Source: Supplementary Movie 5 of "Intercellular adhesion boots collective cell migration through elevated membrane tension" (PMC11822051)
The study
The authors put an artificial, light-switchable adhesion protein, Cph1-PM, on the surface of MDA-MB-231 human breast cancer cells, which lack E- and N-cadherin. Cph1-PM is designed to bind between neighbouring cells under red light and release under far-red light, and it has no intracellular part to link to actin. They test how such adhesions affect cell migration.

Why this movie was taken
It is one of two light-switching tests of a wound-healing assay. A confluent layer of Cph1-PM-MDA cells, given the cofactor PCB, was scratched with a pipette tip. Light was far-red for 6 h, then red for a stated 12 h. Single panel, phase contrast, 10x objective, no fluorescent marker; the cell-free wound lies between cell sheets at the top and bottom. The printed clock (h:min) and light label run from -06:00 Far-red to 16:10 Red, longer than the stated 12 h of red; zero is presumably the switch. One frame every 10 min. Scale bar 100 µm.

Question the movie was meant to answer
How do the cells move at the wound under far-red light, and does anything change after the switch to red?

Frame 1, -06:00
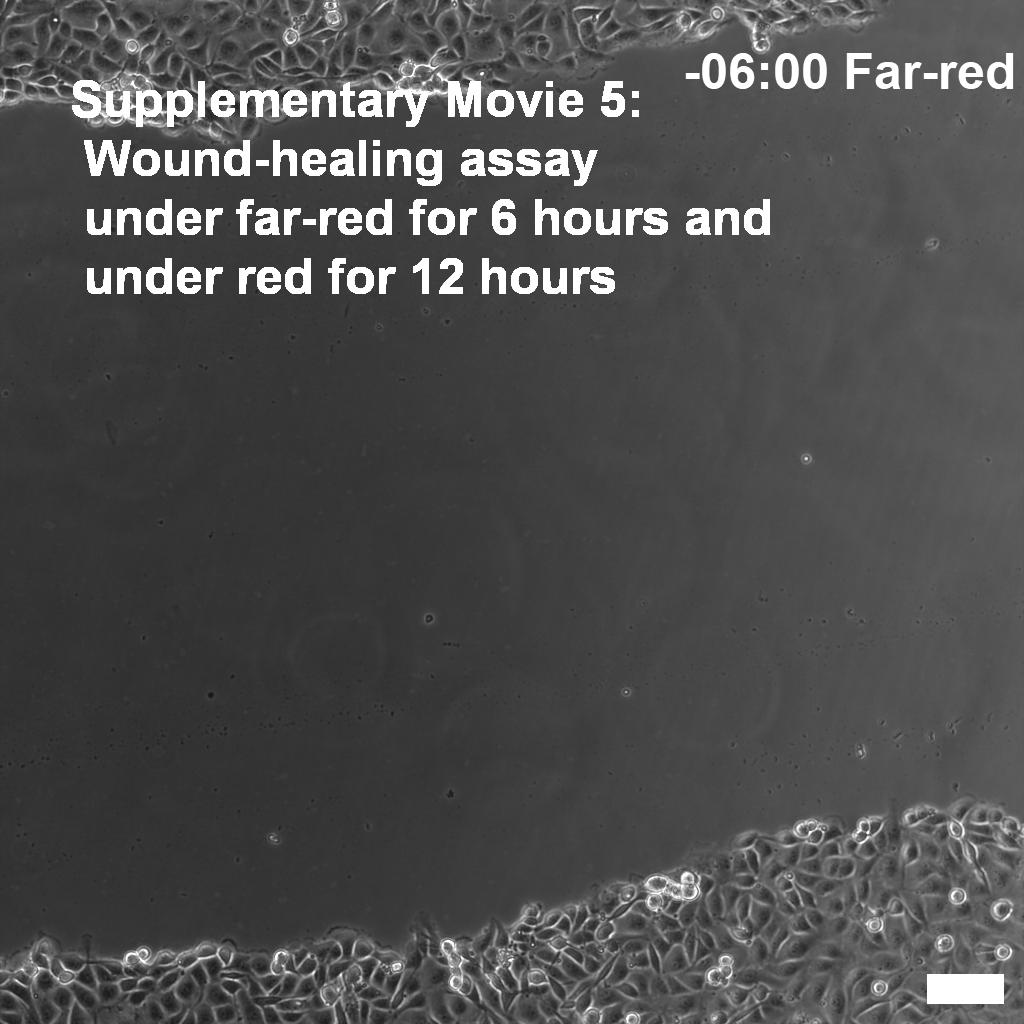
These MDA-MB-231 cells are mesenchymal-like breast cancer cells. Without E- or N-cadherin, they normally migrate largely as individuals, each one pushing out an actin-driven lamellipodium, gripping the substrate through integrins and pulling up its rear. The engineered Cph1-PM, loaded with its chromophore PCB, adds a contact that should bind neighbours under red light and release under far-red. Because it has no link to actin, it can hold membranes together but should not pass contractile force directly from one cytoskeleton to the next, as a cadherin–catenin junction does. The experiment asks whether such a bare adhesion is enough to change how cells enter a wound: as scattered individuals or as a connected front.

At the start of the far-red period, the Cph1-PM bonds should be off, though phase contrast cannot show this. Both sheets are still densely packed with polygonal to spindle-shaped cells, so close packing here reflects confluence and is not proof of adhesion. The scratch has left roughly 1 mm of almost bare substrate, and no spread cells have entered it. The margins are still compact, with few clear protrusions. Rounded, refractile cells at the edges and on the sheets are probably damaged or loosened by the scratch, although some could be dividing.

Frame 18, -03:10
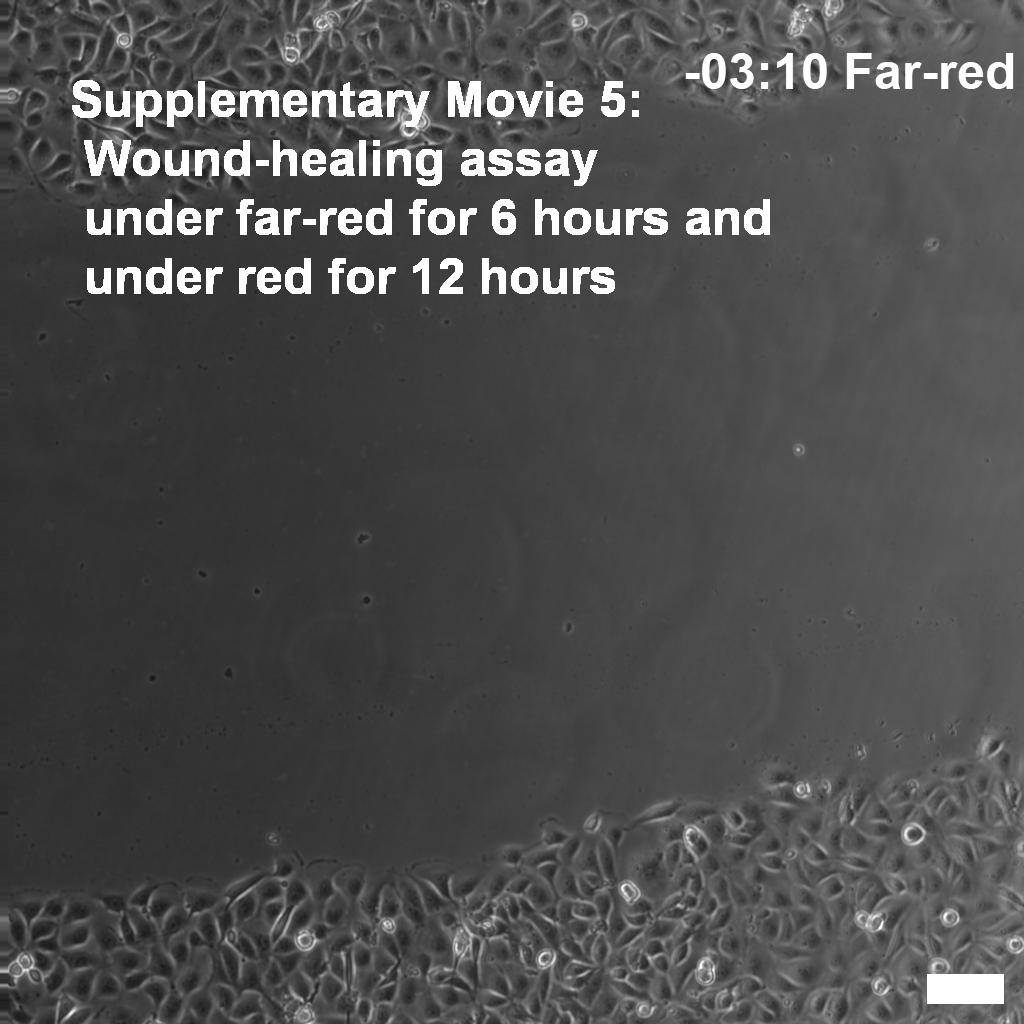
Both sheets are now invading the wound with the Cph1-PM bonds presumably off. The lower margin has advanced roughly 50–75 µm, or about 18–26 µm/h, and the upper margin nearer 100 µm where it can be followed, while fixed debris on the bare substrate stayed put, so this is real migration. The edge cells have changed from a compact rim to flattened and elongated shapes, many pointing into the space. They are probably driven by Rac- and Arp2/3-dependent lamellipodia that form where a cell has no neighbour to inhibit its protrusion.

The lower front is becoming uneven, with some cells slightly ahead, as expected when neighbours pull on the substrate independently. Just behind the leading cells, a very large, flat cell with a granular centre has spread; its smooth, dim body could be mistaken for an opening, but it is a cell, possibly polyploid. No cell has gone far ahead alone. Crowding and contact inhibition of locomotion, which bias cells outward, could keep the front broadly continuous without adhesion, so joint advance does not itself prove cohesion. The refractile clump on the lower margin has dispersed; a few rounded cells remain as the front passes beyond them.

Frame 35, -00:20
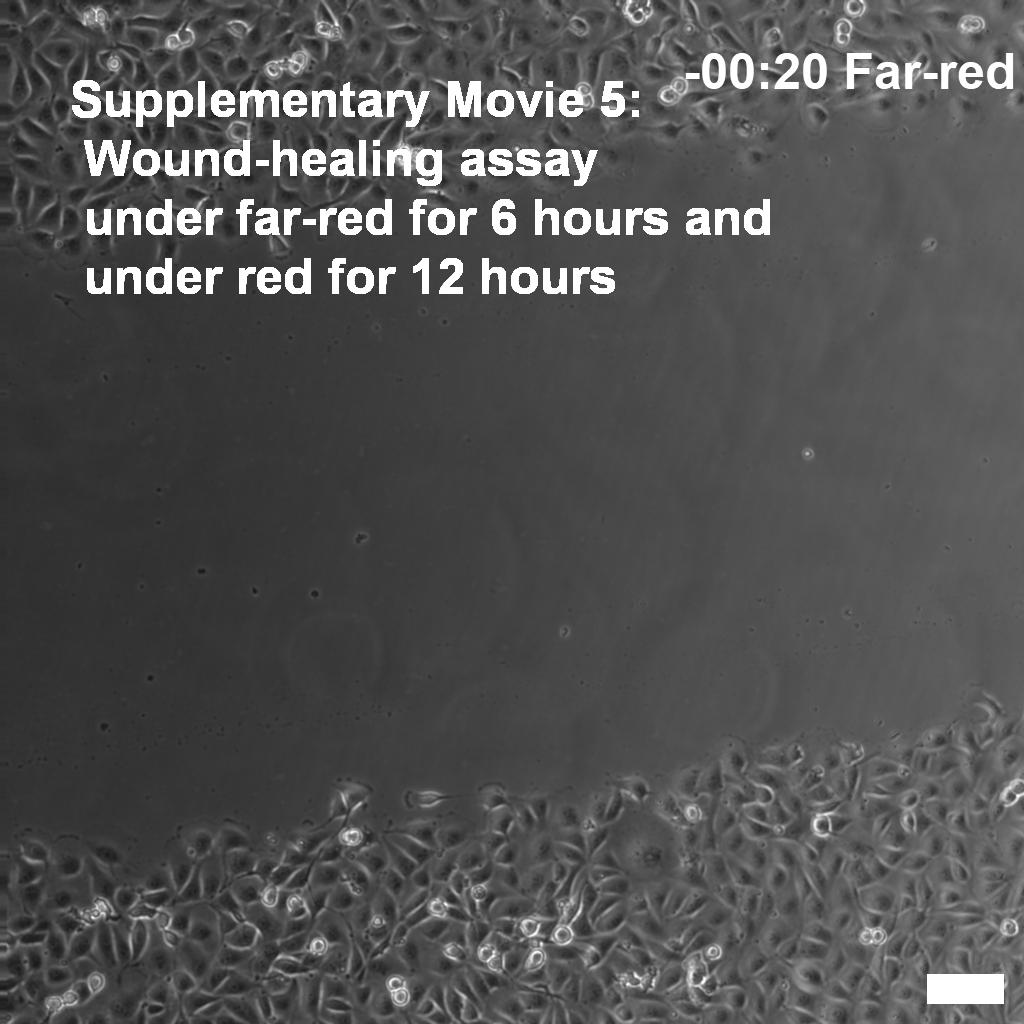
With the Cph1-PM bonds presumably still off, both sheets keep invading, and an edge cell has now pulled well out of the lower margin. It became a teardrop with a broad leading lamellipodium and a narrow rear, and a thin tail, drawn finer from about -00:50, still runs back to the cells it left. It migrated mostly along the wound edge at roughly 90–100 µm/h, while the lower front advanced at only about 12–24 µm/h. Its own polarity therefore steers it, and its neighbours do not hold it back, as expected without cadherins. The thread is probably a retraction fibre or membrane tether, left because its rear did not detach cleanly, so cells can stay linked while moving apart with the engineered bond off. Most cells still advance together, probably through crowding and contact inhibition, although the lower front has become more ragged.

Some rounded cells are dividing: one near the lower front turned lumpy and then looked like a touching pair within about 30 min, and others deeper in also became pairs, so they are not all scratch damage. The very large, flat cell with a granular centre persists just behind the front.

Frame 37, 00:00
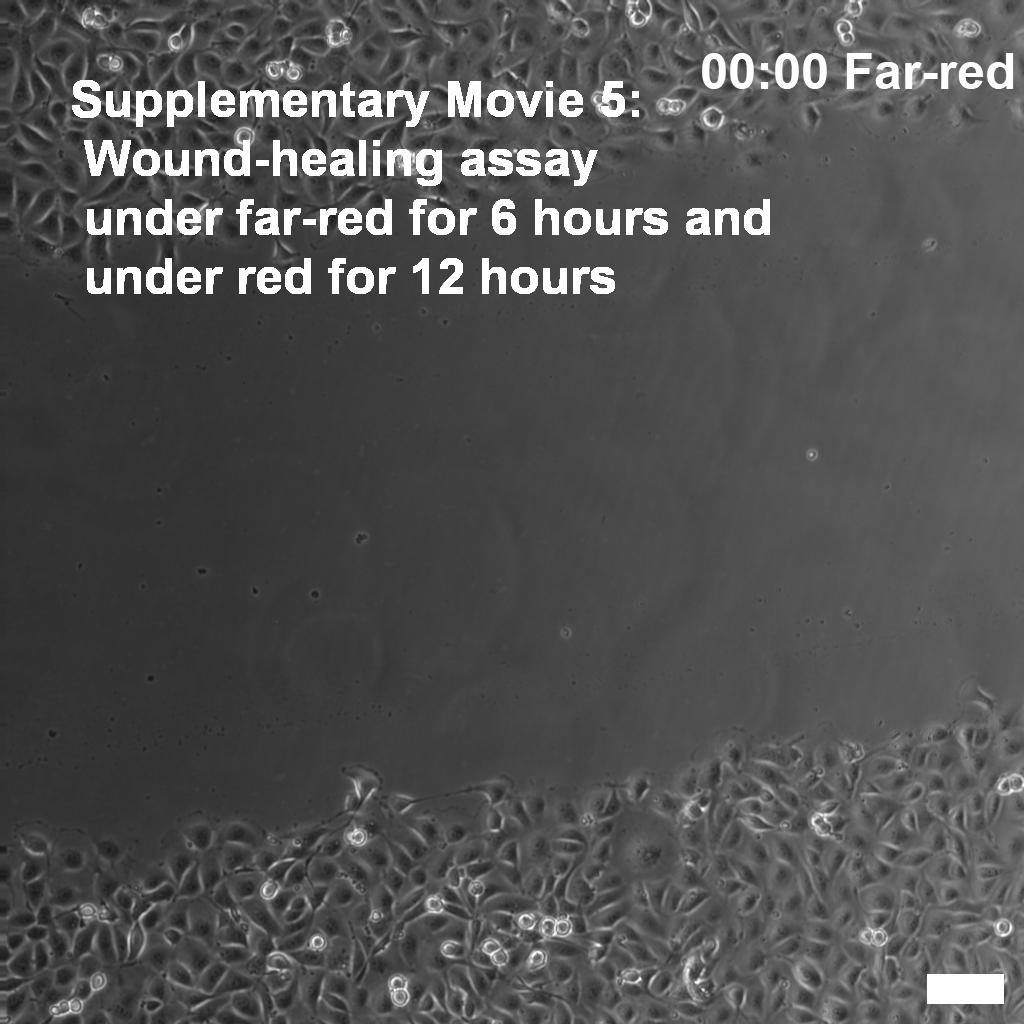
The sheets are still moving as they did under far-red, so this is the baseline for the red switch. The teardrop cell keeps crawling along the lower edge, covering about 30 µm in 20 min, and its front now meets the advancing margin beside the fan-shaped leader. Its thread has lengthened to nearly 100 µm and still joins it to an edge cell, which is itself spreading into the wound. The two cells are thus pulling apart at both ends while the link holds, and they do so with Cph1-PM presumably off. A thread seen later under red would therefore not by itself show engineered adhesion.

Nearby, a cell pushes a broad fan-shaped lamellipodium about 20 µm farther into the wound, trailing a long, narrow rear into the sheet. Deeper in, another rounded cell has become a touching pair, consistent with division, so proliferation continues alongside migration.

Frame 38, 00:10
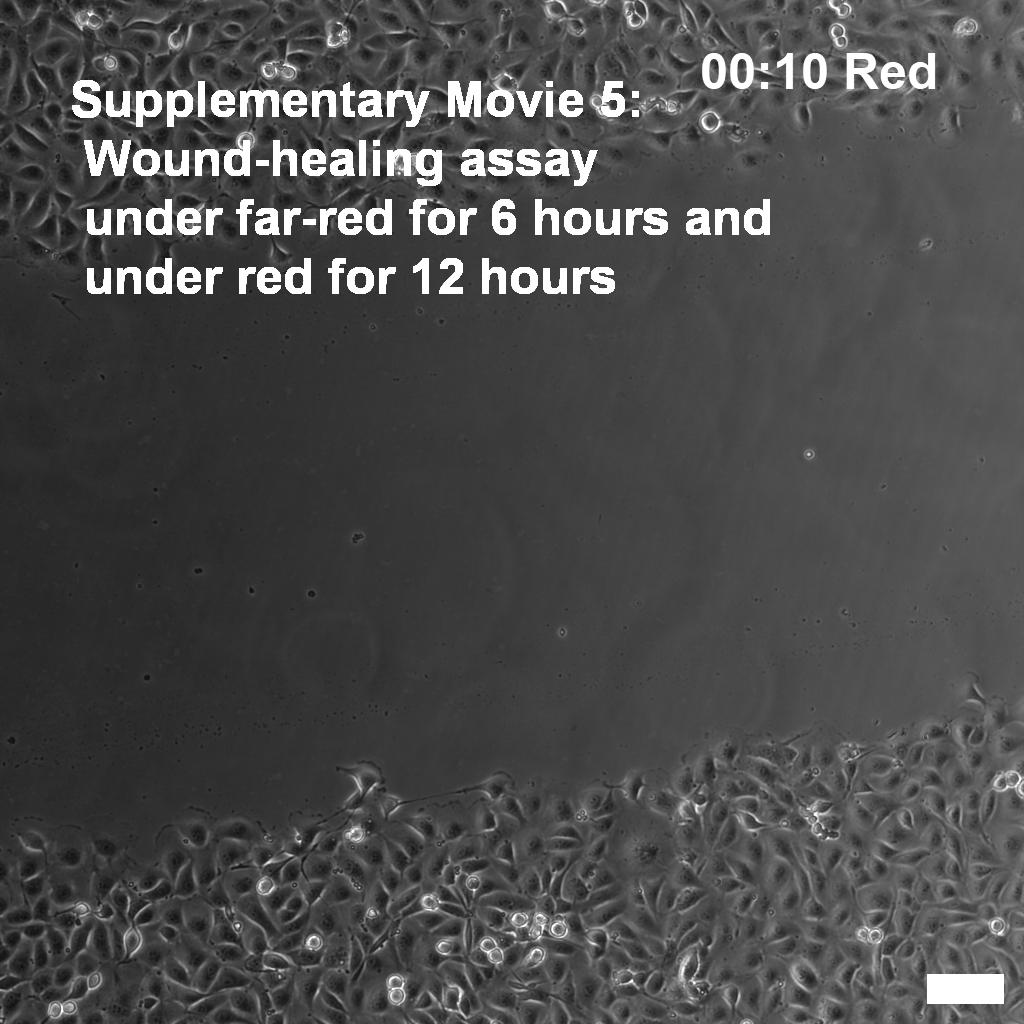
The red light is now on, but the cells have not visibly changed how they migrate. Isolated Cph1 responds to red light within seconds, so the receptors have probably already switched state. Building stable contacts should take longer, because receptors on facing membranes must meet, bind and accumulate, and phase contrast cannot show that.

Momentum set up under far-red continues: the fan-shaped leader widens its lamellipodium and edges into the wound, and the teardrop cell creeps forward, allowing for a view shift of about 5 µm between these two frames. Its thread still reaches back to the edge cell and is slightly longer, so the two ends keep pulling apart. Since this link predates red light, its survival says nothing about engineered adhesion. At about 20–25 µm/h, the sheet would gain only about 4 µm in 10 min, too little to judge a change in speed.

Deeper in the lower sheet, a rounded cell has become lumpy, possibly through blebbing or death, but one frame cannot settle that.

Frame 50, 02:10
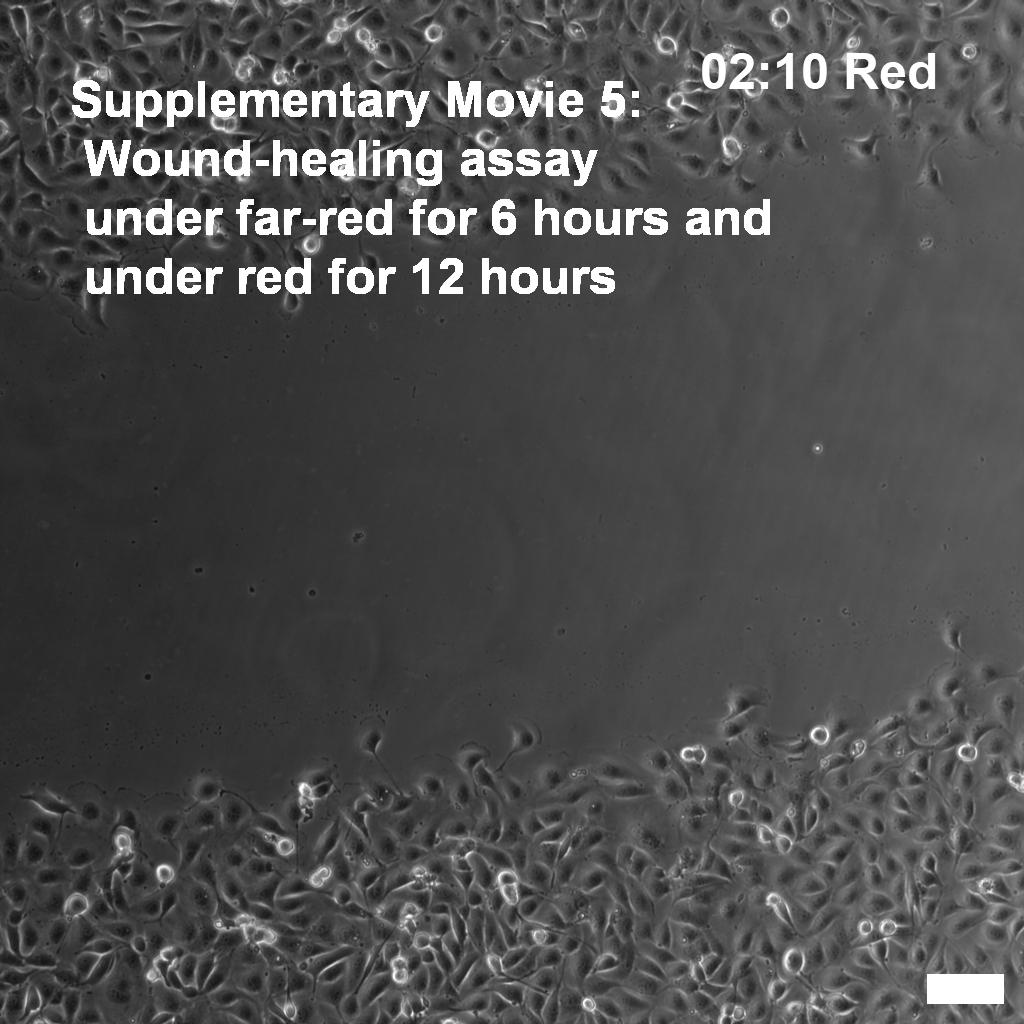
Two hours into red light, the cells still invade as a loose front, so any new Cph1-PM bonds have not visibly made leaders and followers move together. The lower sheet gained roughly 50–65 µm, about 22–30 µm/h, no slower than under far-red. Leaders at both margins now sit farther out, and two on the lower edge crawl with fan-shaped lamellipodia while trailing thin rears toward the sheet. Similar tails formed under far-red, so they may be poorly detached rears rather than engineered adhesions. The earlier long thread gave way between 00:10 and 00:20, leaving short stubs on both cells, so red light did not preserve that link.

In the protruding cluster, one cell rounded up from 01:00 and was displaced some 80 µm sideways and back toward the margin by 01:30, while its neighbour advanced. Rounding weakens substrate grip, so stretched tethers probably pulled it back. It is now lumpy, through division or blebbing. Deeper in, another rounded cell divided into a pair by 01:10, so proliferation continues under red.

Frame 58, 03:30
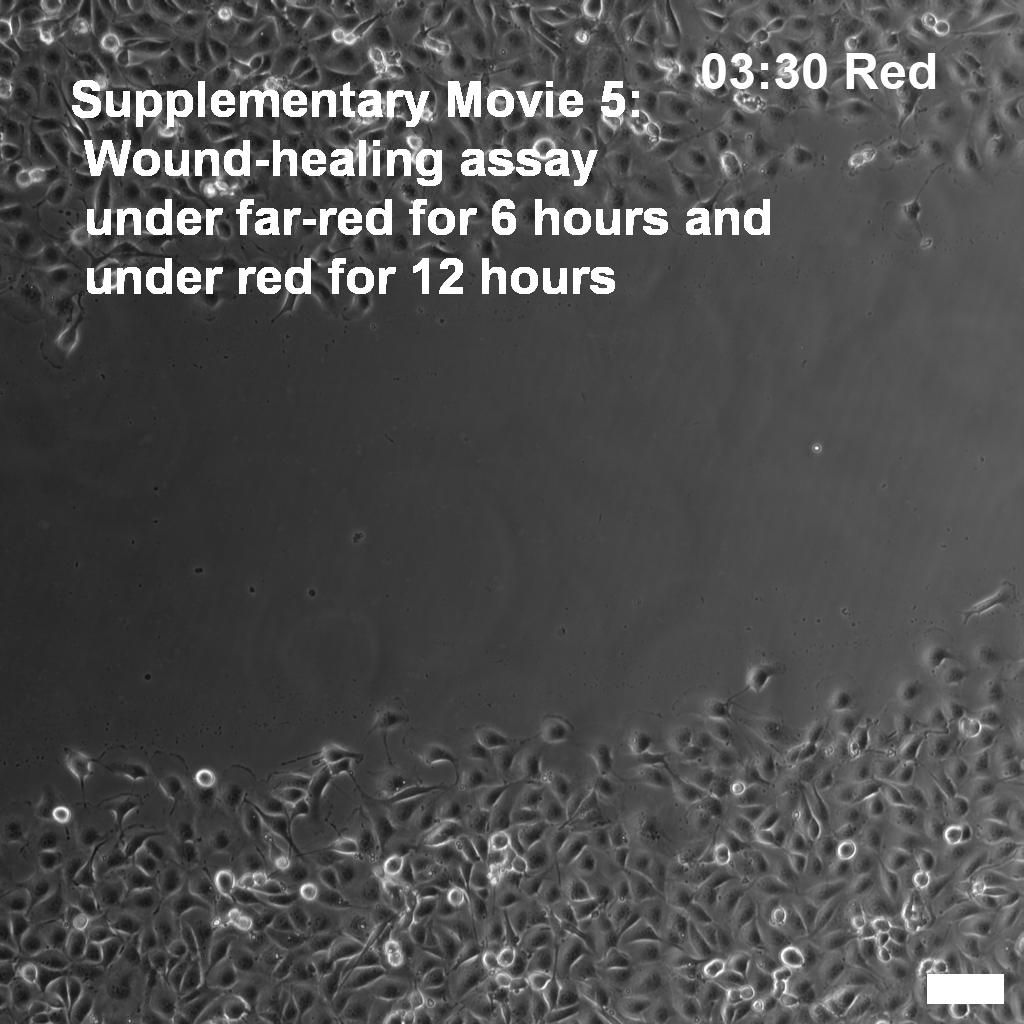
At three and a half hours of red light, the cells still enter the wound as a loose front, with individuals and strands leading. The lower margin gained roughly 25–35 µm, about 20–25 µm/h, so it is no slower than under far-red. At the far end of that margin, one leader crawled about 60 µm and became a spindle with no visible tether, so any Cph1-PM contacts do not hold every leader.

The protruding cluster changed most: several cells stretched behind a leader, aligned into a strand, and gaps opened beside them. Cph1-PM could be holding these membranes together as the cells pull on the substrate, but guidance by neighbours or resistant rears could also produce this. Far-red-like threads still trail other leaders.

The lumpy cell became smooth and round, then was lost as a rounded cell by 03:20, probably by re-spreading. A nearly stationary flat edge cell rounded between 03:00 and 03:20, probably entering mitosis.

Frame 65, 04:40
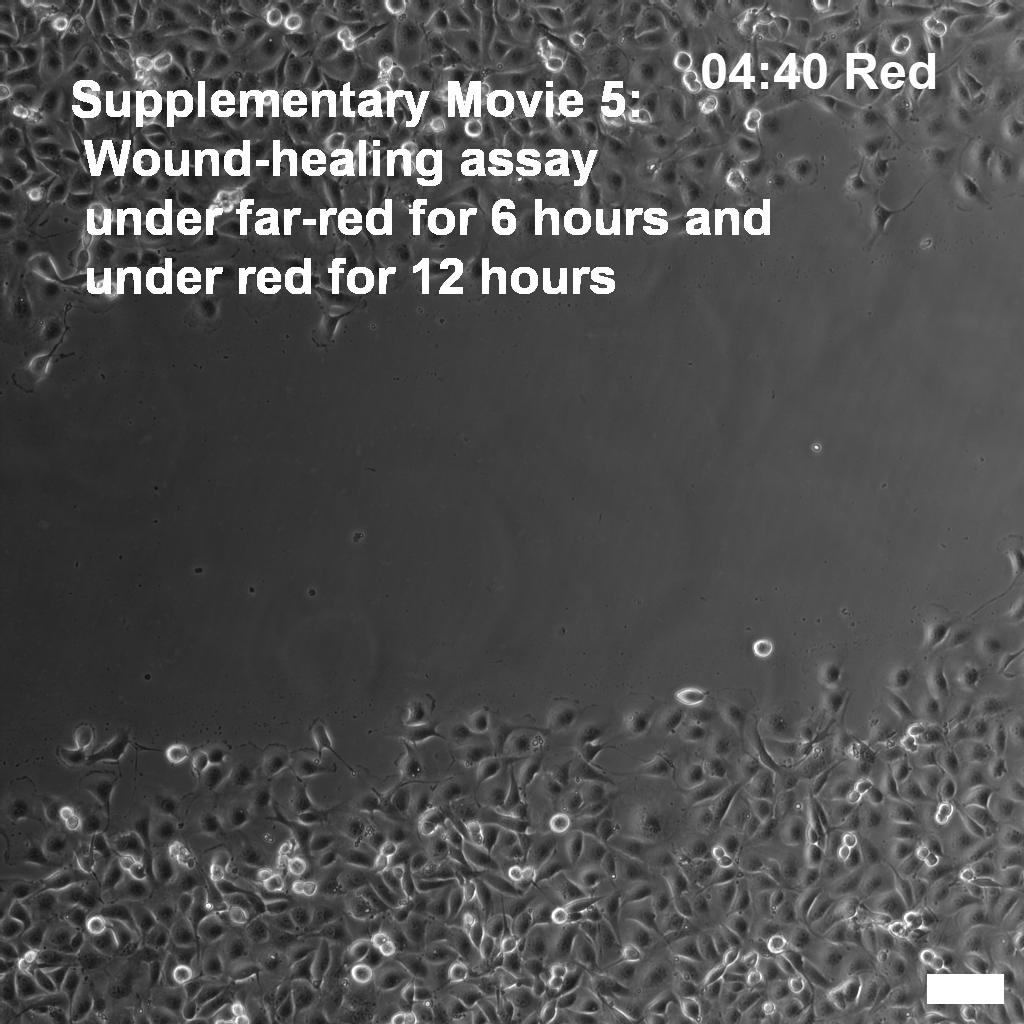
Several leading cells leave migration to divide while the sheets keep invading under red. The edge cell that rounded by 03:20 became a pair by 03:50, confirming the suspected mitosis; another leader nearby rounded from 03:40 and split by 04:20. A neighbour of the first pair has now rounded too. The daughters re-spread at the margin, so division adds cells there.

Rounding also tests the links between cells. The leader of the protruding strand rounded by 03:50, recoiled roughly 45 µm toward the sheet by 04:00, and probably kept going until it lay some 120 µm back, deep among its followers, by 04:20, where it began to bleb. The strand disbanded as cells spread into the gaps, while the cell beside the former leader stayed out in front. The strand was therefore a transient alignment, not a stable Cph1-PM-bonded chain, although stretched tethers may have caused the recoil. By contrast, another leader rounded by 04:30 well ahead of the sheet and stayed there, with no visible tether.

The lower front gained about 20 µm, or 15–20 µm/h, a little less than in the previous hours but within its far-red range, and no greater cohesion is evident under red.

